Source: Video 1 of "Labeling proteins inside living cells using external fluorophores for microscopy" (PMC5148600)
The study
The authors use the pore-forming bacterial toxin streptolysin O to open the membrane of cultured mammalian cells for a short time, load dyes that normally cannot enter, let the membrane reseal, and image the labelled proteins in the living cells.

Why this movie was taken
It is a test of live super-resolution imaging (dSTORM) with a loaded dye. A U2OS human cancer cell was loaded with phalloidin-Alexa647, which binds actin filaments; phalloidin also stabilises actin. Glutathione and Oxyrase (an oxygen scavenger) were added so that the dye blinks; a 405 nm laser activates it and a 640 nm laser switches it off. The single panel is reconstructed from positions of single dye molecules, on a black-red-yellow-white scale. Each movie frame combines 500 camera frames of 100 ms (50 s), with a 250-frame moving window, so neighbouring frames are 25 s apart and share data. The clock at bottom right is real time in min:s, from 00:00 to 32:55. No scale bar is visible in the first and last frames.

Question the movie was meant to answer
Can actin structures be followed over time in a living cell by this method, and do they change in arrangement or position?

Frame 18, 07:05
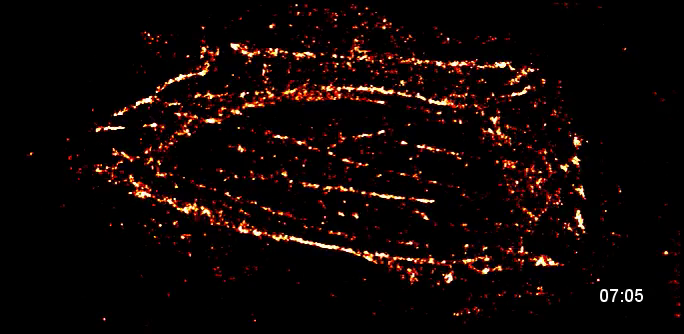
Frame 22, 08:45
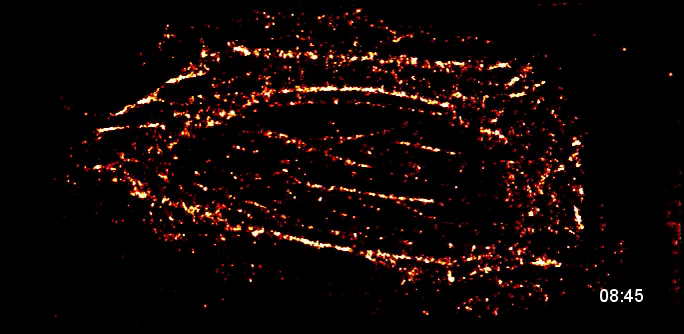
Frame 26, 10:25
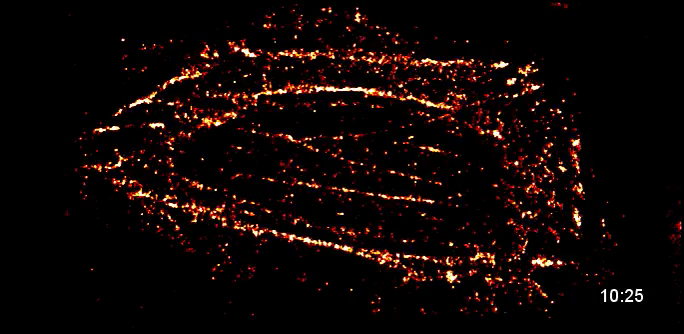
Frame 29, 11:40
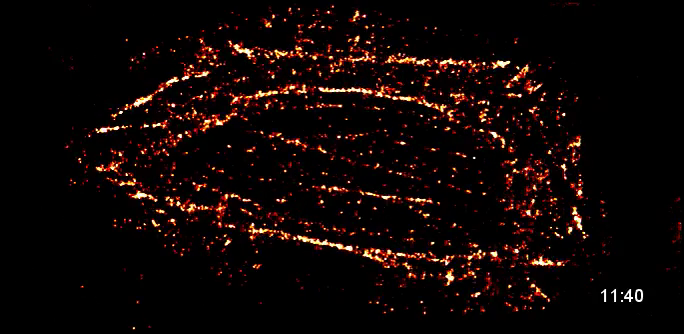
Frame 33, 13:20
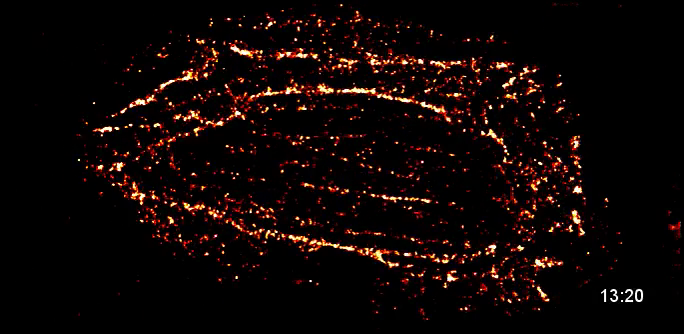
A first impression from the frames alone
The arc delaminates in two episodes, in opposite directions. Seen: one strand leaves the arc inward from about 07:30. From 18:45 the remaining bundle splits again, its outermost strand moving outward until it lies close to the row beyond the arc; by 27:55 the arc is a fan of weaker parallel rows. The gap grows steadily through windows that share no data, so blinking alone does not explain it. Established: transverse arcs in U2OS cells usually flow inward and fuse (PMC4714978). Inference: crosslinks fail, neighbouring strands carry unequal tension, or phalloidin-stabilised filaments can slide apart but not disassemble. Assembly of a new outer bundle is an alternative.

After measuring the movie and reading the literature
Actin arc shifts sideways, then splits again
In the one living cancer cell filmed, most of the label in a curved actin bundle moved to a faint parallel strand while a thin remnant drifted towards the cell centre, and about ten minutes later the bundle split again with its outer part moving outward; the paper reports only the second split.

First, what is missing. This is one arc in one cell. No fixed cell imaged the same way, second live cell, raw localisations or myosin or crosslinker label is available, so neither cause nor filament identity can be tested. Video 2 shows no actin.

The two episodes are both present as continuous tracks when the arc is straightened and plotted against time. The first is not simply a strand peeling inward. A weak outer strand is already there about 9-10 pixels (0.45-0.5 um) beyond the bright one. Across frames 15-20 the outer strand gains and the inner loses in 10 of 10 windows, with the sum kept within 10% in 7 of 10. The remnant then drifts inward by 0.56 um in 7.5 minutes.

Several results limit this. The sum changes in three windows. The gap stays dark throughout in only three; on the left it fills, so part of the arc may have glided or twisted. Switching is generally later towards the left, in all nine combinations of window width and frame subset, but the leftmost window switches before its neighbours. A zipper is therefore an inference. A strict exchange scan passes in 8 of 10 arc windows at that time, against 9 of 3,009 overlapping tests on other structures. Those hits lie on the lower bundle and upper row, also at frames 13-25, so something shared at that time is not excluded.

In the second episode an outer row comes to exceed the middle one in 8 of 8 windows, first on the right but not in simple order. Three rows remain, the outer two about 1.3 um apart.

An inner stress fibre stays within a pixel throughout, strand width does not change, and no common shift occurs. Real movement is thus well supported. New assembly with local loss is the main rival to sideways transfer, and is harder to exclude in the second episode, where band signal falls.

The paper shows the second split, 230 and then 850 nm, in a box on this arc; my wider window gives about 0.55 um at the same frame. In the parts read I found no mention of the first episode or the three rows. The nearest opened result elsewhere is an actin bundle changing its connection in live super-resolution; arc fusion and fibre splitting are known. What is left is one uncontrolled example in a phalloidin-loaded cell.

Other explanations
1. Blinking or sampling only, about 3%: smooth drift over 18 frames, including windows that share no data, with an inner fibre fixed. A fixed-cell test is missing.
2. Stage drift, about 1%: no common shift.
3. Focus change, about 8% for the episode 1 exchange: strand width unchanged at 5 px and other regions do not dim or flash, but strand heights are unknown and some exchange-like hits elsewhere fall at the same time.
4. New bundle outside plus loss inside, about 25% for episode 1: the outer strand brightened slowly from frame 3, and the sum changes in 3 of 10 windows. Against: sum kept in 7 of 10, and phalloidin should slow disassembly (established). For episode 2 it is not excluded: band signal relative to the whole frame falls 112 -> 83 -> 73, and the early outer track is poor.
5. Glide or twist of the whole bundle rather than a switch: open for the left part, where the gap fills.
6. Damage from phalloidin, light or toxin treatment as the cause: not testable here.

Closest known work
Nearest opened: PMC4263135 (passages): live super-resolution of an actin bundle that, in the authors' own possible interpretation, was severed and re-joined an adjacent filament within 140 s. Same: a bundle changes its connection. Differs: end-on severing, not side-by-side transfer.
PMC5148600 (source, opened): reports the second split of this movie.
PMC4714978 (passages): U2OS arcs fuse laterally during inward flow. Same: parallel bundles join. Differs: here signal goes outward, then the bundle splits.
PMC7877910 (passages): states that ventral stress fibres can split into adjacent ones, citing Young and Higgs 2018, which I searched for, did not find and did not read; also an adhesion handed between cortical fibres.
PMC5477492 (passages): flow along fibres reverses after RhoA activation stops; not sideways.
PMC11335285 (passages): lateral fusion of arcs; no splitting in the passages searched.
LEFT AS NEW: one example of signal passing outward between two parallel strands with an inward remnant, before the published split.

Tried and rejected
Rejected: stage drift and blinking alone; a simple inward peel for episode 1, since most signal went outward.
Withdrawn from my first version: that the gap stays dark in general (true throughout in 3 of 10 windows), and that episode 2 runs simply from right to left.
Added tests: exchange, sum, gap, width and saturation per window; the same exchange scan on three other structures. The lower bundle, which also moves inward by about 8 px, gives hits in 3 neighbouring windows, so the scan does not by itself separate exchange from steady movement.
Ten literature searches gave no sideways transfer between actin bundles. PMC6281606, PMC6397297 and PMC6368602 were opened and gave nothing matching.

